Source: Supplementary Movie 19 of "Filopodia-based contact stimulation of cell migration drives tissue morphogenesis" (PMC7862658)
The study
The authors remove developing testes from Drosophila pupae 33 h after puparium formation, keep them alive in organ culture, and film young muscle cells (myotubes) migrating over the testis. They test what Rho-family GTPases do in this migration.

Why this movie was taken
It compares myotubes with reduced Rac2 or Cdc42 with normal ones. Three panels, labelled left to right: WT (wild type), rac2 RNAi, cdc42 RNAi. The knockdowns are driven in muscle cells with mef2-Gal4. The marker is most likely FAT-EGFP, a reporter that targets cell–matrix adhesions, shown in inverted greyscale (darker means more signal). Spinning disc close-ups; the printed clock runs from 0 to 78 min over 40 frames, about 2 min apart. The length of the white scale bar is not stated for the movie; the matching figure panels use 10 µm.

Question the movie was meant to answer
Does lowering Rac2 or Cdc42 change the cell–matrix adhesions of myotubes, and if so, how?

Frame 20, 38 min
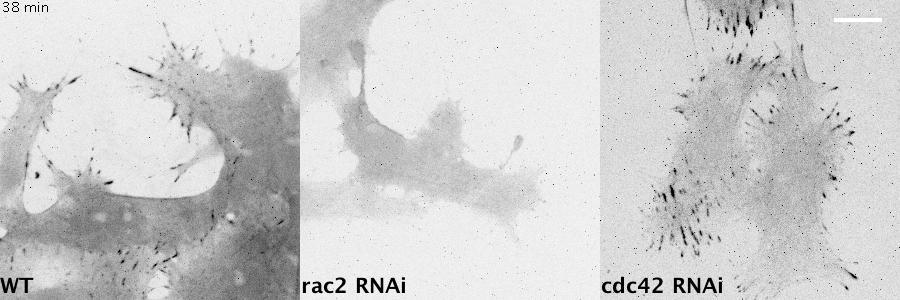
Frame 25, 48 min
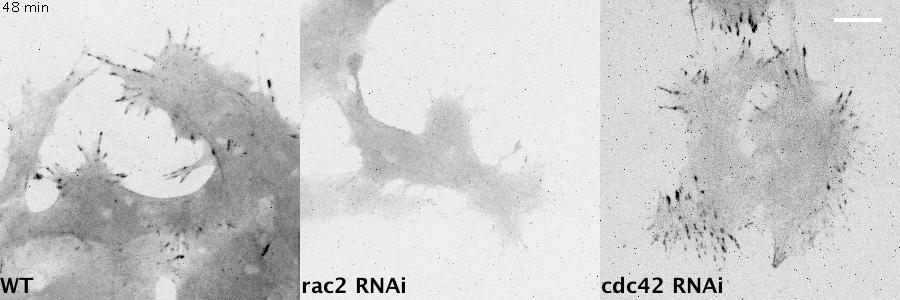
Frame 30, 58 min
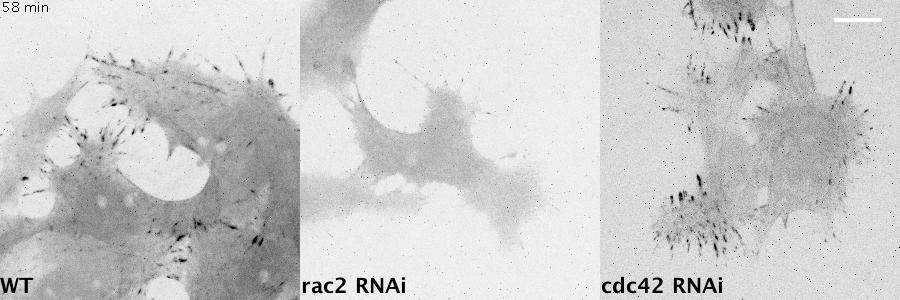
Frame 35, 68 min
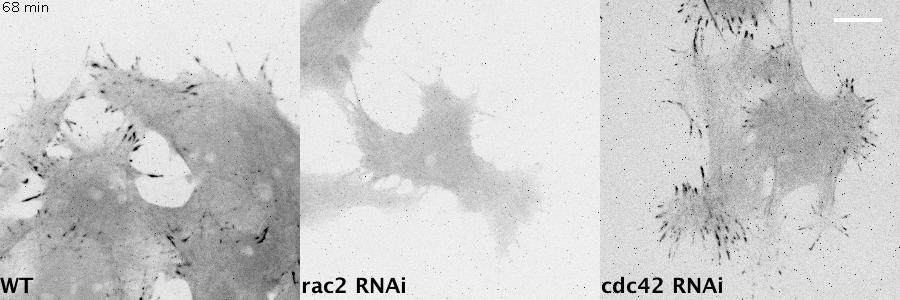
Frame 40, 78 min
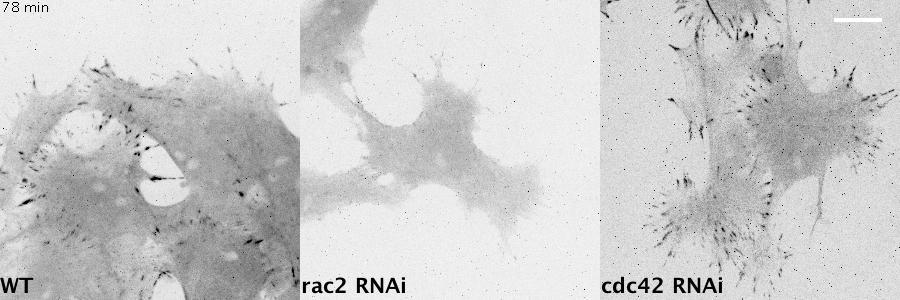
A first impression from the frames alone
A later plaque-bearing finger matures at almost the spot where the forked process held a plaque before it collapsed. In the frames: at 40-50 min the forked process carries small plaques at its far tip. At 52-54 min a faint strand spans the gap from this process to the lower cell's edge. The process then collapses and no plaque is seen at 56-58 min. At 60-62 min a faint thin plaque, now on a finger from the opposite cell, appears at nearly the same place and on the same line. It becomes the dense plaque of 66-78 min, and its thread points to the remnant of the old process. Inference: this may not be a random new finger. The withdrawing process may have left a retraction fibre, a membrane thread or deposited matrix/integrin that the other cell reuses, or a very thin intercellular bridge may have survived. This would be substrate memory or handover of an anchor site between myotubes. The notes treat the finger as new.

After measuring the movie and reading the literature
A muscle-cell anchor near an old anchor site
Once, in one closing gap between young fly muscle cells, a cell built a strong anchor about half a micron from a place its neighbour had gripped about a quarter of an hour earlier; whether the old site mattered could not be tested, and anchors across the rest of the panel showed no detectable reuse of old sites.

What could not be tested comes first. This is 1 event in 1 gap, with no membrane or matrix label, no drift correction, and no assignment of plaques to cells across the panel. Whether the second cell used the first cell's site is therefore open.

Seen: in the wild-type panel a forked process of the upper-right cell projects into a closing gap. Its far-tip plaque sits at x 157-161 at 42-46 min, slides to x 170 by 52 min, and is gone at 54-58 min. A new plaque, on a finger from the opposite cell, is at (159,173) at 60 min and persists, dense, to the end. Movie 9 is a mirrored copy of this recording and shows the same event with the authors' own tracks. The new plaque is about 0.5 µm from where the old one gripped 16-18 min before, but over 2 µm from where it was last seen.

The connecting strand is weak. A faint line is visible by eye at 50-54 min, but it is not above the null at 50-58 min, while the same test clearly sees the new thread at 60 min. A thinner thread would be missed. This cuts both ways: it shows neither a bridge nor a continuous finger of the lower cell.

Is the coincidence surprising? Only 3.2% of the gap is as close to an old plaque position, which favours reuse, though the case was hand-picked. Across 363 wild-type births, earlier deaths within 5 px are at 1.05 times local density (0.67-1.50), and 45 planted reuse events were detected at 2.45. At 3 px, the scale of this event, the interval is 0.50-2.14, so a doubling remains possible; cdc42 RNAi leans above 1 without separating from it. An earlier, looser null gave a small wild-type excess (11.6 vs 7.5%). Widespread strong reuse is not supported; rare or between-cell reuse is untested.

The best explanation, inferred, is that the lower cell, which already showed a plaque-bearing point aimed along this line, advanced a finger into the shrinking gap (about 60%). A surviving thin overlap as guide is the main rival (20%), then a left-behind fibre or deposit (12%).

The source passages, Fig. 3 and Fig. 6 do not describe handover. The nearest known result is that cultured cells leave footprints that help later cells. A single-plaque handover between neighbours would be a new case of that kind; this movie suggests it at most once and does not establish it.

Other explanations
1. Surviving thin filopodial overlap or bridge that guides the finger, about 20%. For: faint strand by eye at 50-54 min on this line; the later thread points to the old process's remnant. Against: not above the null at 50-58 min; a thread under 3-4 grey levels is not excluded.
2. Retraction fibre, matrix or integrin deposit reused by the other cell, about 12%. For: 2.3 px match to the earlier site; 1.4-3.2% of the gap is as close. Against: 10.8 px from the last position; no enrichment detected in the panel, though the 3 px interval is wide. No membrane or matrix label, so untested.
3. A fixed favourable feature of the testis surface, about 6%. Surface not imaged; deaths 22-34 min earlier are not enriched either (1.03, 0.60-1.51 within 5 px).
4. Drift or camera artefact producing the coincidence, about 2%. Against the plaque itself being an artefact: it is large, grows, and the authors tracked it in Movie 9. Drift cannot be excluded as a source of error in the distance.

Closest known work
Nearest, opened in passages: PMC8257581. MDCK cells leave long-lived footprints, and a second batch of cells on a surface conditioned by the first spreads and migrates better. Same: later cells use what earlier cells left. Differs: whole cells on printed lines, no single adhesion site. Left as new if true: handover of one plaque site between two neighbouring myotubes - not established here.
PMC4167701 (opened in passages): it cites that sites where filopodia first adhere often direct later adhesions, a statement about the cell's own lamellum. PMC5651867 (opened in passages): second filopodial extension starts from an adhesion at the tip, same cell. PMC5695906 (abstract only): fly hemocytes lay laminin streaks that support their migration. PMC7614879 (abstract only): retraction fibres as memory across mitosis. PMC7862658 (source, opened in passages): no handover found.

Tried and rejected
First ridge scan: its null was dominated by neighbours of the best line, discarded. Shifted-edge null: WT 11.6 vs 7.5% at 5 px, 20.1 vs 18.8% at 8 px, 26.2 vs 25.7% at 10 px; cdc42 15.1 vs 14.6% at 5 px. The 5 px WT excess was not seen after allowing longer tracking gaps and using a ring-density null (1.05), but both were changed at once, so which removed it is unknown. Other WT ratios at 8-20 min: 1.22 (0.50-2.14) at 3 px, 1.11 (0.83-1.43) at 8 px. cdc42 RNAi (355 births): 1.38 (0.82-2.05) at 3 px, 1.31 (0.97-1.73) at 5 px, 1.19 (0.95-1.43) at 8 px, all leaning above 1 but not separable from it; at 22-34 min 0.88-0.96. rac2 RNAi: 17 tracks, too few. Phase correlation cannot measure tissue drift here.

